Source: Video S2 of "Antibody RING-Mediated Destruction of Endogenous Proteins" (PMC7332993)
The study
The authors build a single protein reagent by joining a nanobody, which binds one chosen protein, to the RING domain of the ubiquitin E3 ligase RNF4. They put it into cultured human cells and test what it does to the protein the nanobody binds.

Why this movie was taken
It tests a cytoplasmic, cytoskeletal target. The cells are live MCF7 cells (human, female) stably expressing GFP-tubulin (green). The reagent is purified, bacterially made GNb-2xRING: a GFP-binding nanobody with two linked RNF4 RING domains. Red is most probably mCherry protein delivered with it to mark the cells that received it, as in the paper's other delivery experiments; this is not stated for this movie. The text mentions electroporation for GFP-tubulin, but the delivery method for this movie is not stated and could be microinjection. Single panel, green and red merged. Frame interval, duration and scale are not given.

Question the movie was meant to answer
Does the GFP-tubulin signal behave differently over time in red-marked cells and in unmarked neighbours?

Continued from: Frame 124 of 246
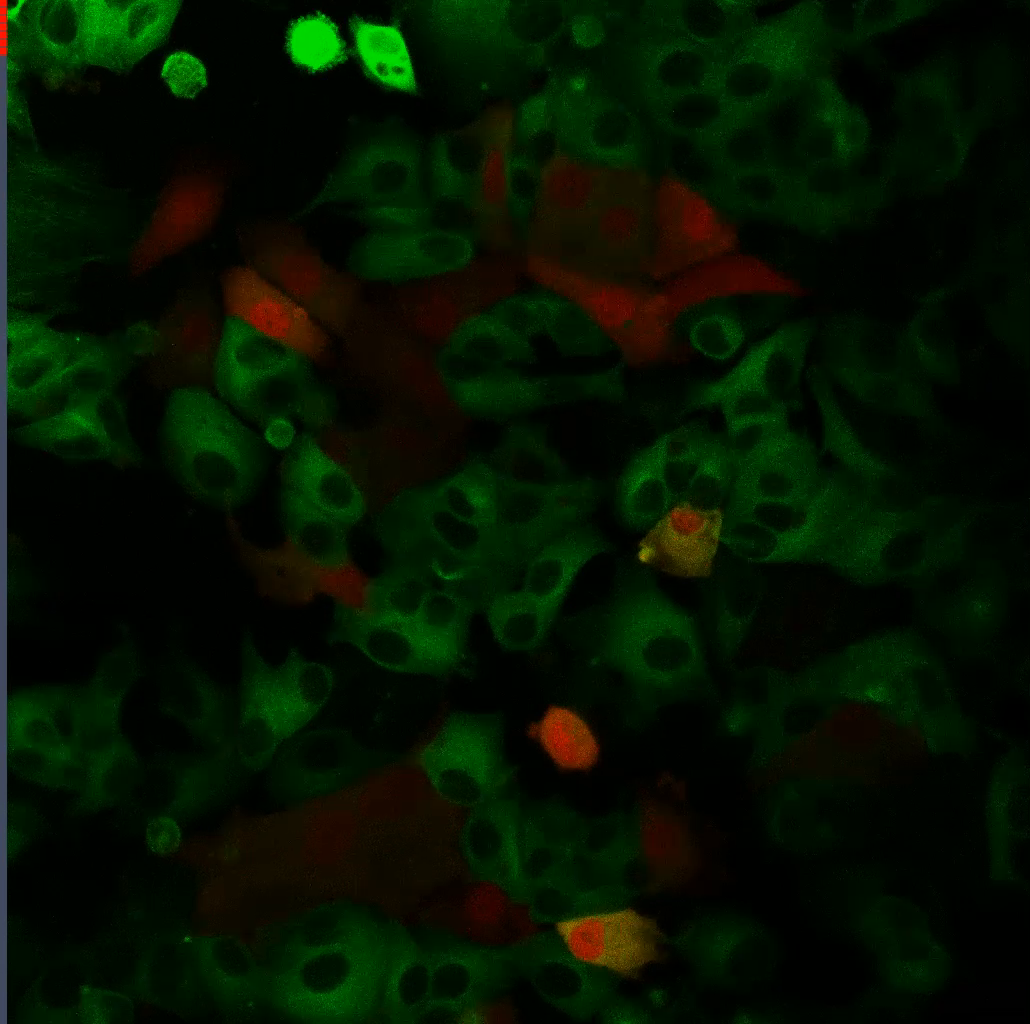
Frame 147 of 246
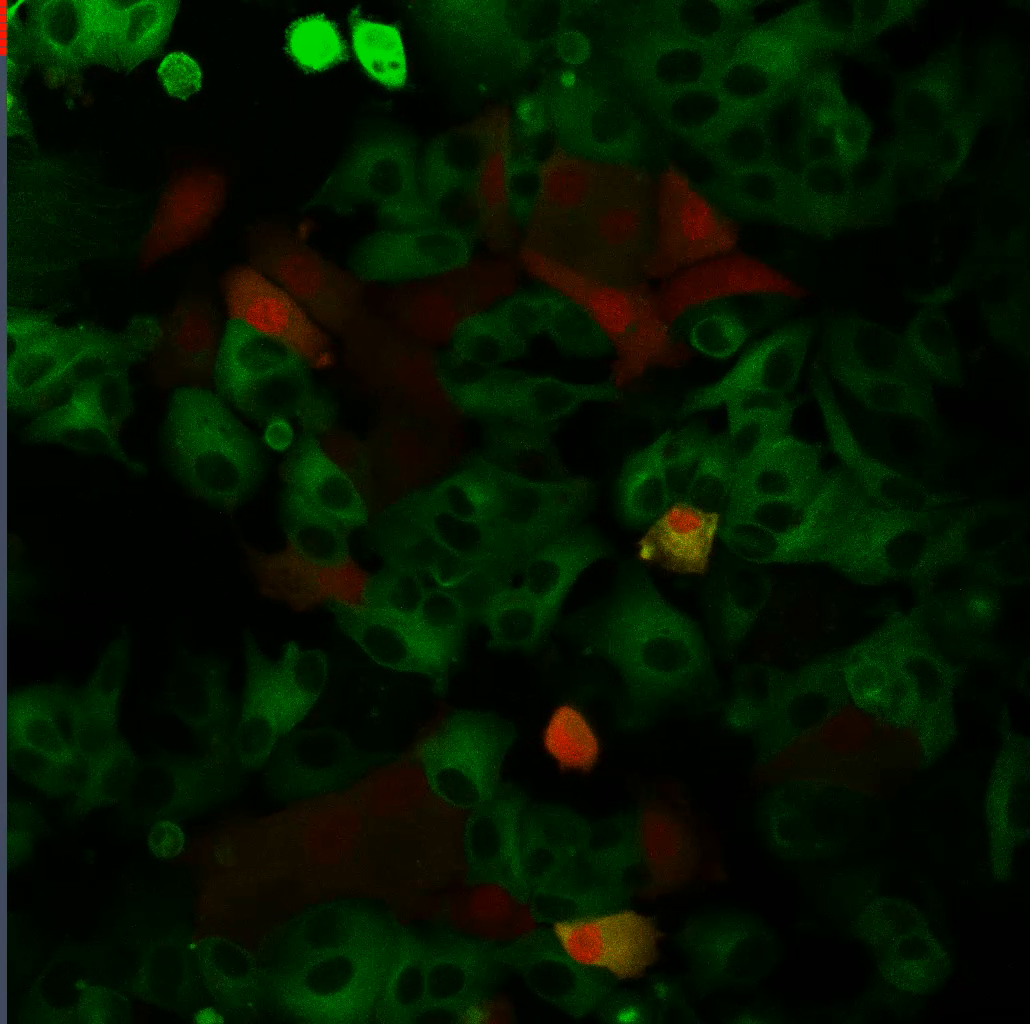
The bright double-positive cells still resist visible clearance. In the cell with the bleb-like body, cytoplasmic GFP and mCherry rise together by about a third late in the interval while its footprint begins to shrink, so retained protein is probably being packed into a thicker cell. Some focal change may add to this, since unmarked neighbours brighten modestly, and new tubulin synthesis need not be invoked. The lower double-positive cell keeps its GFP, and the large flat marked cell stays at its low level.

Cells with little GFP-tubulin remain motile. One in the upper mCherry-rich cluster steadily pushes a jagged protrusion, probably actin-driven, toward unmarked cells, where a GFP-positive cell narrows and a gap widens. The faintly marked cell near the lower double-positive one withdraws its frayed protrusion. The compact mCherry-rich cell absorbs its flank bulge, then bulges at another edge, so its cortex still contracts and recovers without dividing.

In the unmarked group that earlier held one of the compact foci, the GFP patch left by that focus resolves into rounded, rim-bright territory with a paler centre and a second, smaller one beside it. These are probably daughter cells re-forming nuclei after mitosis, since a spindle-like focus stood at the same place, but separation itself was not resolved and a cell entering focus would look similar.

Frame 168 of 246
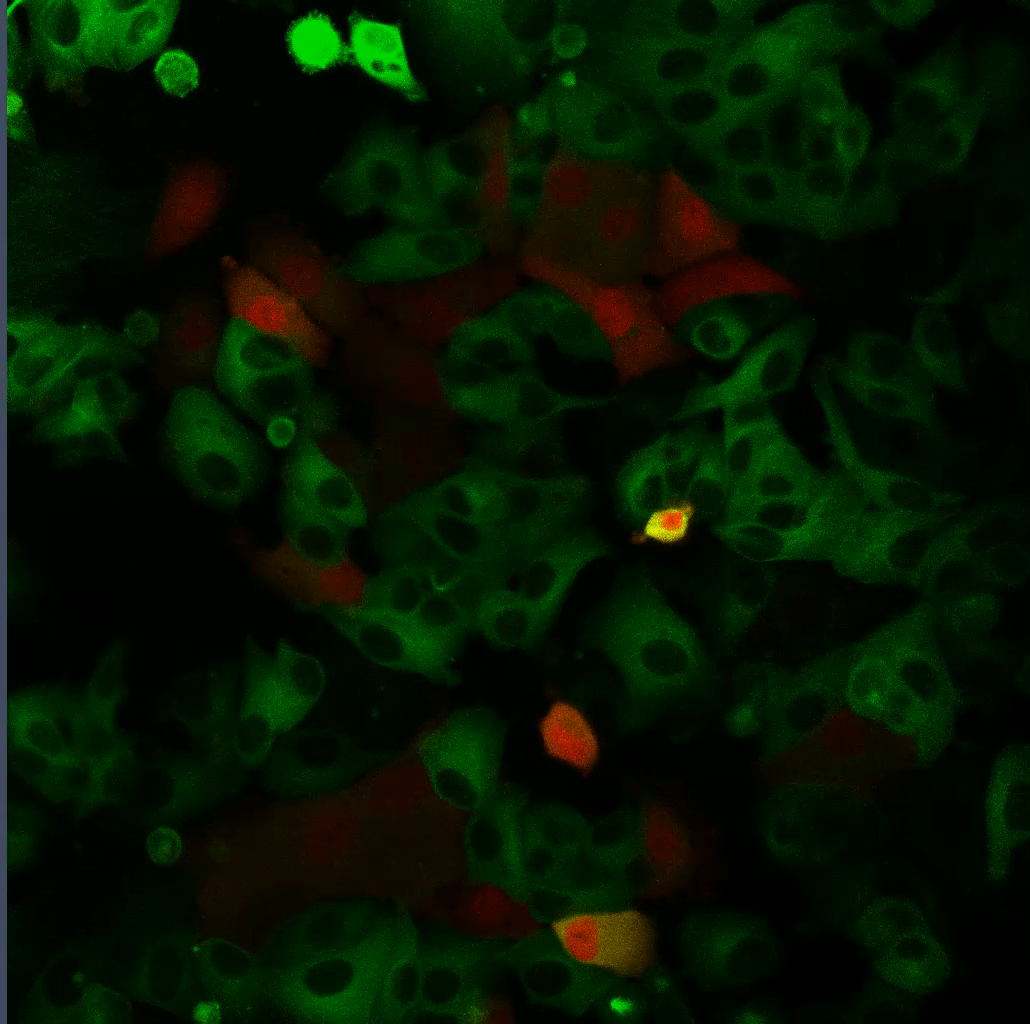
The cell with the bleb-like body now contracts sharply instead of clearing its tagged tubulin. Its free edges pull in toward the unmarked cluster, fastest in the first half of the interval and then slowing, until it covers about half the area it had at the start of the interval. Cytoplasmic GFP and mCherry brighten together and in proportion as it shrinks, so retained protein is probably being packed into a thicker or more condensed cell, not newly made.

Actomyosin contraction with loss of adhesion is the likely driver, leaving thin, mCherry-tinted tails at the corners that look relatively poor in GFP-tubulin. In other cells, microtubule loss releases GEF-H1 and activates RhoA (PMC7399486), but abundant GFP cannot tell polymer from dimers, and stress or early death fits too. The nucleus still excludes GFP-tubulin, which argues against mitosis so far, and neighbours do not contract with it.

The lower double-positive cell stays spread and GFP-rich, so contraction is not a uniform response. The depleted cells also stay spread. The compact mCherry-rich cell briefly extends a small process, then becomes more angular, so it is still motile. In the unmarked group, the two rim-bright bodies with paler centres become clearer side by side, which strengthens the reading of a recent division there.

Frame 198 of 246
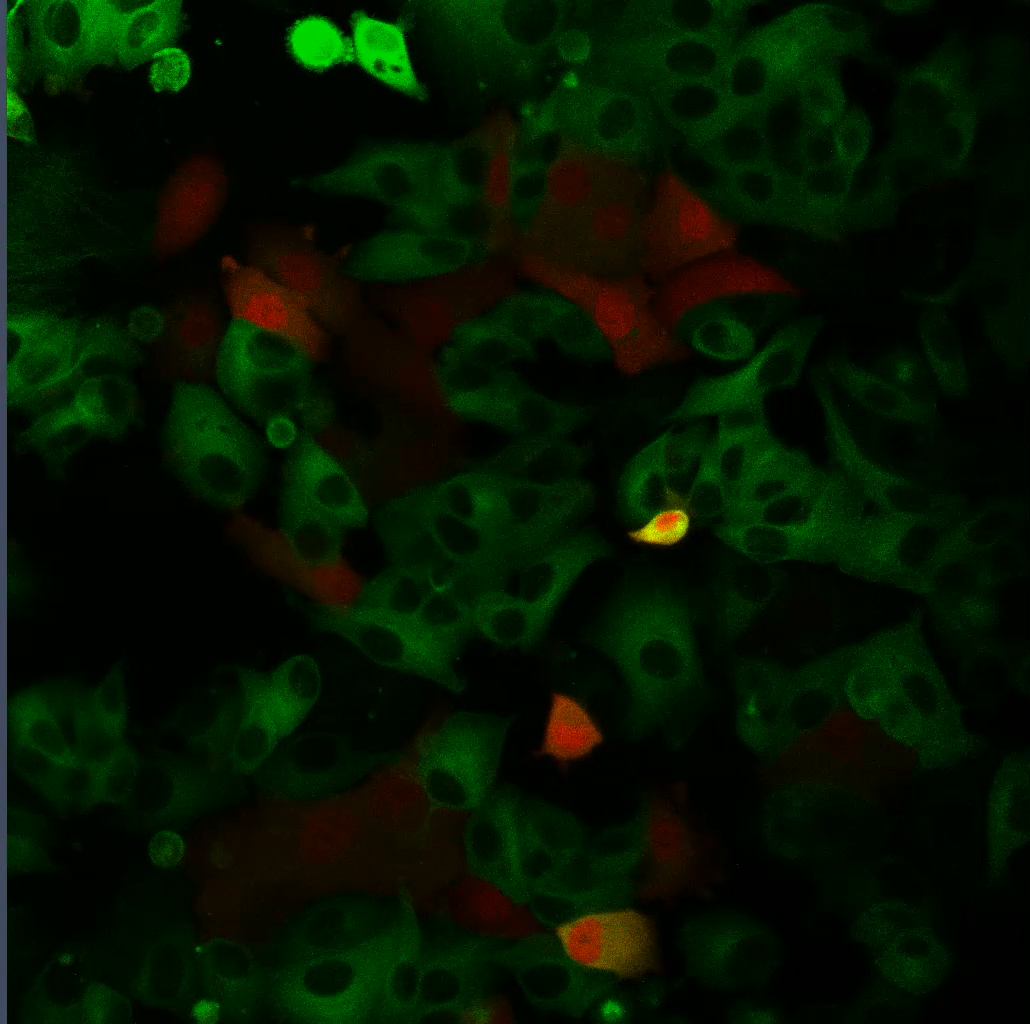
The sharply contracted cell settles into a stable, polarised shape instead of continuing to collapse, so early death becomes less likely, though stress remains possible. Over the interval it smooths into a teardrop: the knob on its free side becomes a broader, GFP-tubulin-filled tail, its opposite side keeps a thin, mCherry-tinted strand toward the unmarked cluster, and its nucleus becomes more oval. Continued cortical tension against a few remaining adhesions would probably produce this shape. The intact nucleus still excludes GFP-tubulin, arguing against mitosis, and the cytoplasm remains GFP-rich, so tubulin clearance is still not visible there.

The compact mCherry-rich cell changes from oval to triangular by about midway, then holds that form with small spikes at its base. It covers no more area than before, so this is reshaping of a still-contracted cell, probably through new adhesions or protrusions at its corners, and not a return to its earlier spread.

The lower double-positive cell retains its GFP-tubulin, and the large flat marked cell stays depleted. In an unmarked cell, a diffuse GFP patch sharpens into a pointed focus, through either microtubule clustering or a focal shift.

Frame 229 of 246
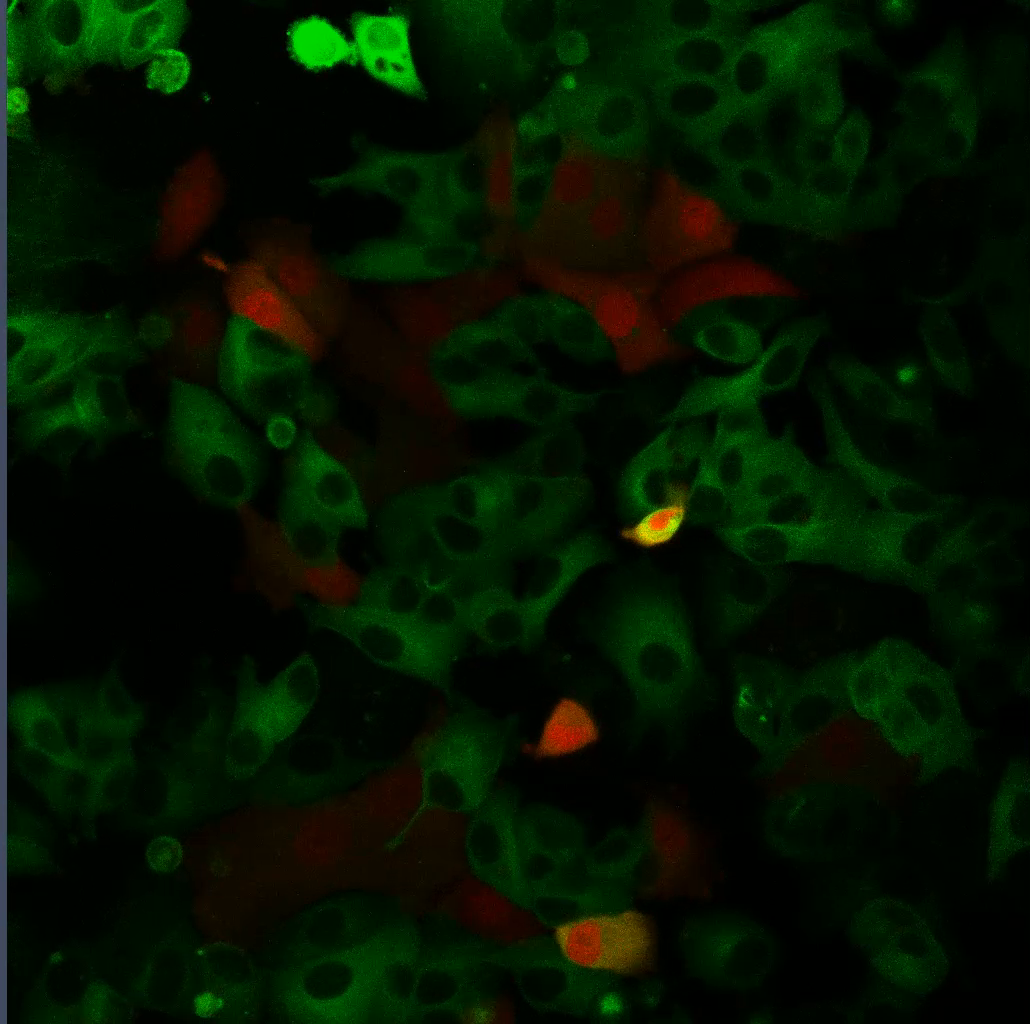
The contracted double-positive cell keeps remodelling without clearing its tagged tubulin. Its teardrop gradually narrows into a two-ended spindle shape as the strand toward the unmarked cluster thickens with both proteins, probably cytoplasm flowing into a surviving attachment or a new protrusion, and the cell regains a little area. Its other tail narrows and looks relatively poorer in GFP-tubulin. The nucleus still excludes GFP-tubulin, so the cell is neither visibly dividing nor disintegrating.

The compact mCherry-rich cell withdraws its basal spikes, then late on pushes a blunt process from one corner without enlarging, so it remains contracted but active at its edge.

Unmarked cells show what intact tubulin supply permits: one sends a long, thin GFP-tubulin-filled process across the large flat marked cell, probably microtubule-supported. In another, the pointed focus becomes several bright streaks and spots, through bundling, clustering or a focal shift; no bipolar spindle is evident.

The lower double-positive cell stays GFP-rich, and the large flat cell stays depleted with no recovery.

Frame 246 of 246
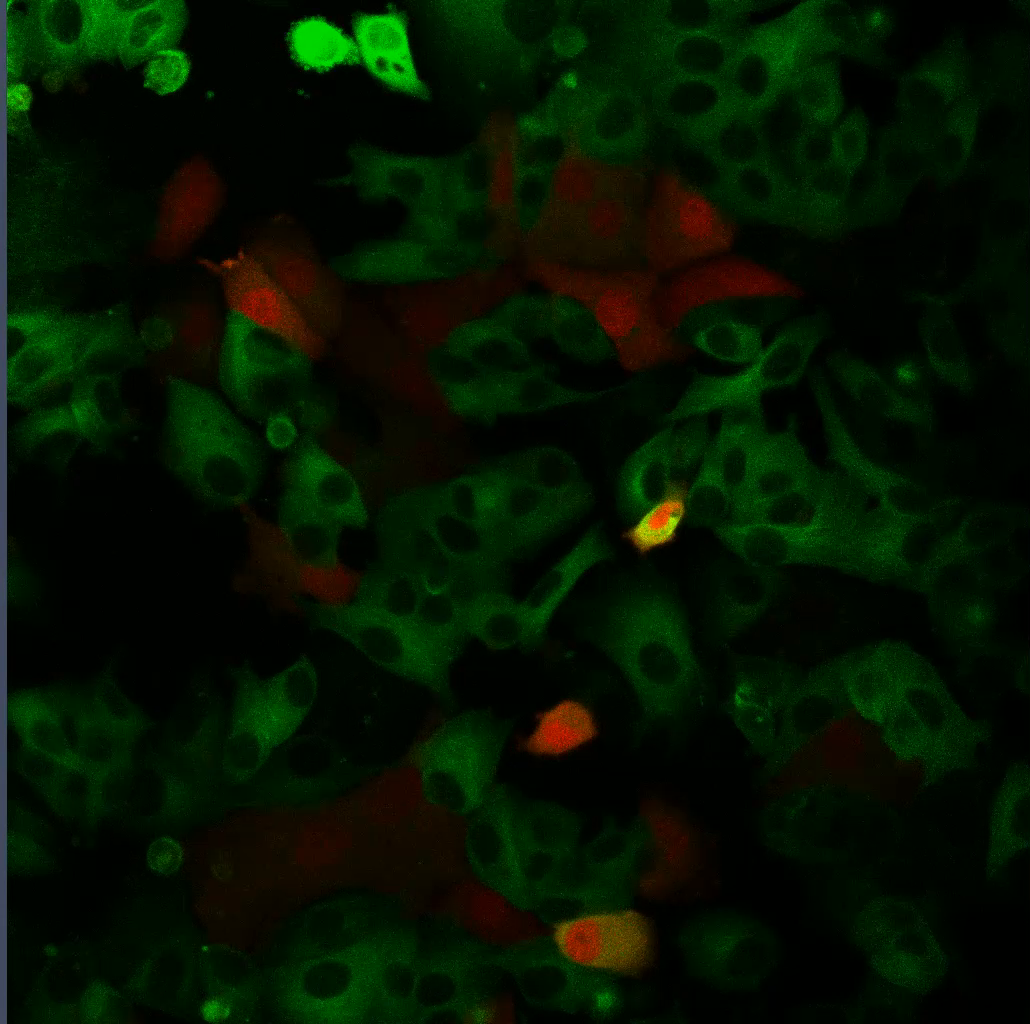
By the end, the bright double-positive cells have changed shape more than their tubulin content. The contracted one draws its free-side tail into a blunter, spiky edge while its nucleus becomes more elongated, still excluding GFP-tubulin in a GFP-rich cytoplasm. The lower one stays spread and GFP-rich. The compact mCherry-rich cell rounds its triangular outline and absorbs its blunt process into a broader corner, so its cortex is still active.

Unmarked cells remodel too: the thin process over the large flat marked cell withdraws early, and another cell stretches into a narrow bridge with an elongated nucleus, probably under tension. The bright streaks persist without forming a spindle.

Overall, two kinds of marked cell end GFP-poor beside GFP-rich unmarked neighbours. The spread, fainter ones, including the large flat cell, lost their GFP-tubulin during filming and have not regained it, which is the strong evidence for selective degradation. The most strongly marked ones were already GFP-poor at the start and changed little, so early degradation or low initial expression remain equally possible for them. The persistent double-positives show that mCherry uptake alone does not guarantee clearance; reagent activity or tubulin load may limit it.

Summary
Tubulin cycles between soluble dimers and microtubules, and the reagent should ubiquitinate GFP-tagged subunits for proteasomal disposal. At frame 1 the spread, fainter mCherry-marked cells, including the large flat cell, still contain cytoplasmic GFP-tubulin. They lose it progressively: the flat cell's GFP falls to about 70% by frame 23, half by frame 41, under a third by frame 62 and about a quarter by frame 77, while its mCherry does not fall. It then stays low through frame 246. A spread cell beside it in behaviour, next to the unmarked arc-bearing cluster, declines faster, and a barely marked binucleate cell becomes almost invisible by frame 62. The most strongly marked cells are already GFP-poor at frame 1 and change little.

Two bright double-positive cells keep abundant GFP-tubulin. One contracts to about half its area between frames 147 and 168, then becomes elongated without dividing. The compact mCherry-rich cell rounds by frame 62 and later turns triangular without regaining area. Most other depleted cells stay spread, probably supported by untagged tubulin, which this movie cannot show. Frame numbers cannot be converted to time here, and each recorded image is held for about three frames.

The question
Yes, in most marked cells that have GFP to lose. GFP-tubulin falls selectively in the spread, fainter marked cells while unmarked neighbours largely retain it. Comparing frames 1, 23, 41 and 62 shows this best: averaged over the fainter marked areas, GFP falls by about two-fifths by frame 62, against almost no change in unmarked areas, and there is no recovery by frame 246. The broad, moderately marked cells of the upper group lose GFP more modestly. A tilt or focus change dims one side of the field until frame 22 and is corrected at frame 23, but the loss in marked cells is not restored by it. Contrast with adjacent unmarked cells argues against bleaching or focus as the cause.

The movie answers the question clearly for GFP behaviour, but only partly for mechanism. Two double-positive cells are exceptions, and the movie has no inactive-RING, mCherry-only or proteasome-inhibited control; the paper's other movie, with a nuclear speckle target whose GFP fades within about half an hour in marked cells, has none either. It also cannot separate soluble tubulin from polymer.

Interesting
1. The double-positive cells resist clearance through frame 246, although barely marked cells clear. mCherry brightness therefore does not predict loss. A large tubulin load, inactive reagent or limited proteasome capacity could explain it. I am confident of the persistence, not the cause. Measure reagent and GFP-tubulin per cell, and vary the dose.

2. mCherry moves into nuclei throughout the marked cells. In the lower double-positive cell the nucleus starts at roughly 0.6 times the cytoplasm, passes it by about frame 41 and reaches about 1.7 times by frame 147, although GFP persists. Slow nuclear entry after recent delivery would begin this, but exceeding the cytoplasm needs nuclear retention or greater accessible volume. Nuclear contrast alone is a poor measure of GFP loss. I am confident of the redistribution, not its cause. Test with mCherry alone and separate-channel confocal stacks.

3. One double-positive cell contracts abruptly while retaining GFP-tubulin (frames 147–168), whereas depleted cells mostly stay spread. Stress, or partial microtubule loss releasing GEF-H1 and activating RhoA (PMC7399486), could cause this. The contraction is clear, but a link to the reagent is speculative because it is a single event. Image microtubules and a RhoA sensor, with RING-dead reagent and ROCK inhibition as comparisons.

4. The large flat cell loses GFP at a fairly steady rate until about frame 50 and then levels off. A saturated degradation step followed by a balance with new synthesis could produce this, but display-scaled intensities make the curve shape tentative. Repeat with linear intensities and a translation inhibitor.

